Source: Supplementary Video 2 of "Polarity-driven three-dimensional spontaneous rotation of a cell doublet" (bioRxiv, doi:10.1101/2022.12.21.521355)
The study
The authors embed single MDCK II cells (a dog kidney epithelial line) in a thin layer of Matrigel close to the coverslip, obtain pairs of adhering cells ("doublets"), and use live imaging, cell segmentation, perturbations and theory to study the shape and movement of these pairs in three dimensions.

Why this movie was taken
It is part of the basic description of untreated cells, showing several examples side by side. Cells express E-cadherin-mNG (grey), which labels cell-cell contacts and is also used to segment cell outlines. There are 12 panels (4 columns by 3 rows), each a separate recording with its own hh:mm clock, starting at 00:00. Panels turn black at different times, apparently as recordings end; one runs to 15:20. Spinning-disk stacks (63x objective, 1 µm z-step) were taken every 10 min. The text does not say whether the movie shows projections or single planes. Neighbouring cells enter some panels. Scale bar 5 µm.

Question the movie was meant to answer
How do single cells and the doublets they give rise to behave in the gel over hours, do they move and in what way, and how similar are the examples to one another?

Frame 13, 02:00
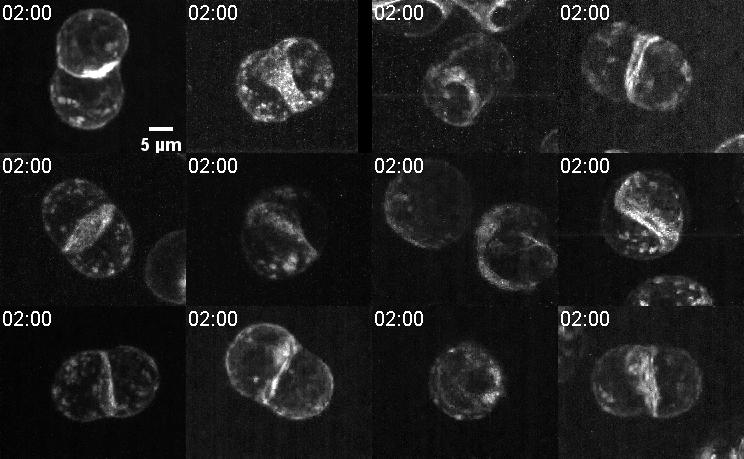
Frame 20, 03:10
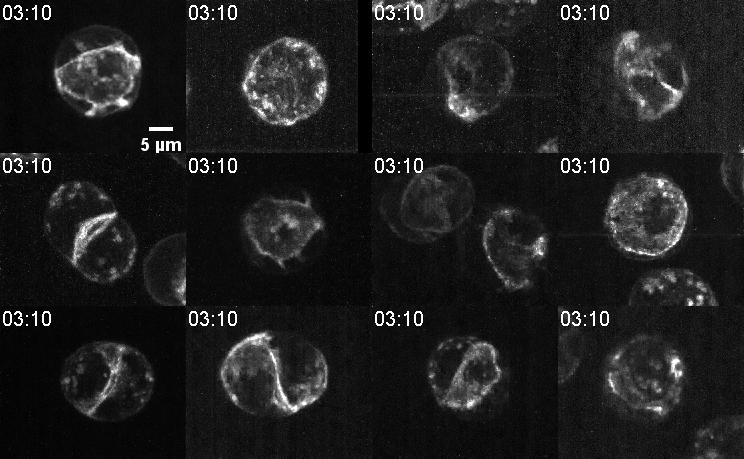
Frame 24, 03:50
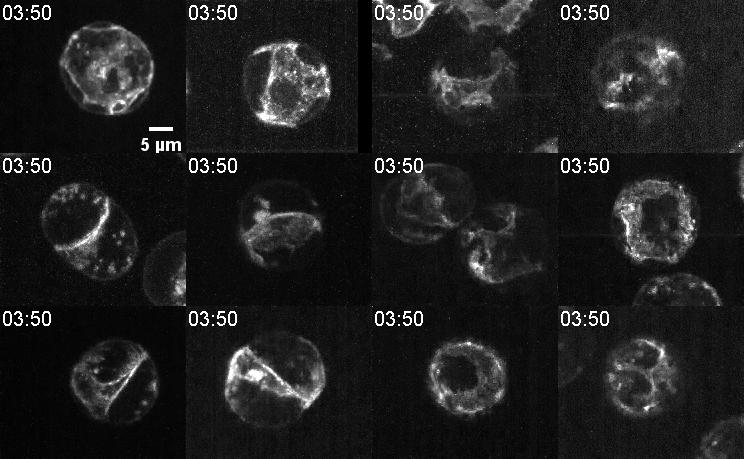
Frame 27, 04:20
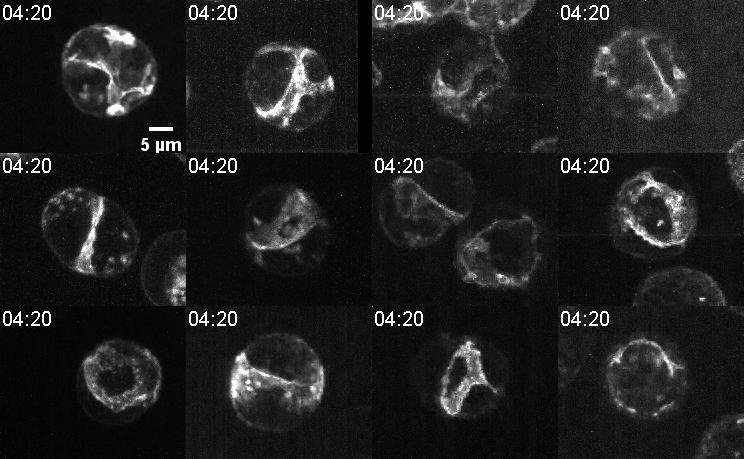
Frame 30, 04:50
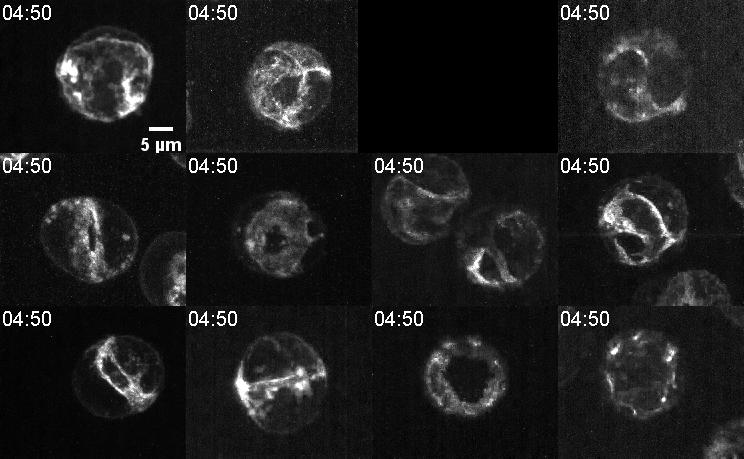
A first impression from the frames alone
A lasting, often off-centre E-cadherin-free window in a contact that stays flat while the doublet turns. Seen: face-on contacts show one sharply bounded dim window with E-cadherin around it. The window returns after many edge-on passages. The sheet is a thin line without a bulge at 04:30 (third bottom-row), 10:40 (second middle-row) and 14:50 (right-hand middle-row), and the window is back afterwards in the same pair (04:50, from 10:50, and 15:20). Known: polarising MDCK pairs build an apical patch at their first contact before a lumen opens. Inference: this is probably a closed apical patch that persists for hours without inflating while the pair rotates. A mechanical alternative is that E-cadherin is swept to a tense rim. Why the window does not swell into a lumen over as much as 12 h is not explained by the background. Rotation or cortical tension might hold it shut, or fluid secretion may not have started.

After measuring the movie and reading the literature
The dark hole in the contact is probably apical
The dark hole that keeps reappearing in the contact between two rotating kidney cells is real; the paper's other movies suggest it is the young apical surface or lumen, and E-cadherin alone cannot show whether it is open or shut.

Two tests are missing. This movie carries no apical marker, and no movie here measures the space between the membranes. The identity of the hole is therefore an inference, and whether it is open is untested.

What is seen: the daughters of one MDCK cell share a disc-shaped contact, bright with E-cadherin, which later has a dark hole. The hole was measured in 7 of 7 named pairs (27 views): 20 to 98 µm2, with 7 to 19% of the surrounding peak signal, against 31 to 75% in nine rough early controls. It returns after edge-on passages. It is not always off-centre, and three pairs have irregular contacts for hours, so a single window lasting 12 h is not shown.

The contact is also not generally flat. In the paper's 14 doublets the interface bends more as rotation speeds up, by about 0.7 to 1.4 µm, and its straight example was turning slowly. The thin lines noted are selected moments.

The other movies point to an apical domain. In SV1 podocalyxin lies in low-E-cadherin contact regions in 4 of 4 tracked aggregates, in 43, 43, 31 and 35 of 43 frames. In SV5 actin fills the hole in 2 of 2 doublets. Against this, the SV1 test can pass when podocalyxin sits beside an unbroken line, and one aggregate lost its patch in 11 frames, several with an unbroken contact. The paper itself says 'most but not all'.

Failure to inflate cannot be read from E-cadherin, which marks the collar and not the lumen wall. One SV1 aggregate shows a hollow podocalyxin ring in 8 of 43 frames while turning. In three edge-on frames of one SV5 doublet actin is about twice as thick as E-cadherin; a fourth frame shows the reverse and tilted frames are nearly equal. That support is thin, and most SV1 patches are not visibly hollow.

The authors report a lumen at the interface rotating with the doublet, citing this movie, and map a low-E-cadherin region en face. Apical patches at the first MDCK contact are established; the nearest paper, from the same group, describes lumen nucleation at the contact after division. What is left is whether rotation or tension slows opening, which is untested here. I score the finding low.

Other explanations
(1) Mechanical clearing of E-cadherin to a tense rim without apical identity: 0.07. For: E-cadherin surrounds the hole; some SV1 contacts lack a podocalyxin patch for hours. Against: podocalyxin patch in 4 of 4 tracked SV1 aggregates and actin in 2 of 2 SV5 doublets. No tension test exists here.
(2) A single plane cutting a curved contact: 0.02. Ext. Fig. 1 labels E-cadherin from the beginning of Movie 2 as maximum projections, and Fig. 1d compares plane and projection. Curvature could still distort window shape.
(3) Nucleus or vacuole shadow: 0.03. A maximum projection is not darkened by a nucleus, and the hole narrows as the sheet turns edge-on.
(4) Within the apical reading, a patch held shut by rotation or tension: 0.07. For: most SV1 patches are not hollow. Against: 1 turning aggregate had an open ring. Saturation and resolution limit both.

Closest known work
Nearest: PMC12238380 (opened by passage; same group, 2025). Same: MDCK cells nucleate a lumen in the middle of the contact after division or on meeting; lumen index 0.3, below pancreatic spheres. Differs: lumen counting and fusion, not rotating-pair E-cadherin windows.
PMC4822036 (opened by passage): podocalyxin delivered to the first MDCK contact; an apical membrane at the two-cell stage later delimits an open lumen. No rotation.
PMC11609601 (opened by passage): pre-apical patch in MDCK doublets in Matrigel as origin of the lumen; fixed cells.
PMC9753465, PMC10656516: abstracts only.
Left as new: only the window areas and depths over hours, which are a description of a reported structure.

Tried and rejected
Automatic Otsu hole detection missed most visible windows. Left-hand middle-row off-centre values (neighbour in mask) and edge-on widths of tilted contacts were not used. SV1 red saturation (23% of red pixels) can hide hollows and widen patches, so solid patches were not called closed; single hollow frames in two other aggregates (27; 39) were not counted as lumens. Patch size over time in SV1 was not used because one plane cuts a turning patch differently each frame. The earlier statement that the flat line is explained by the label was lowered from 0.85 to 0.7, because it rests on 3 frames of 1 doublet with 1 contrary frame, plus 1 aggregate.

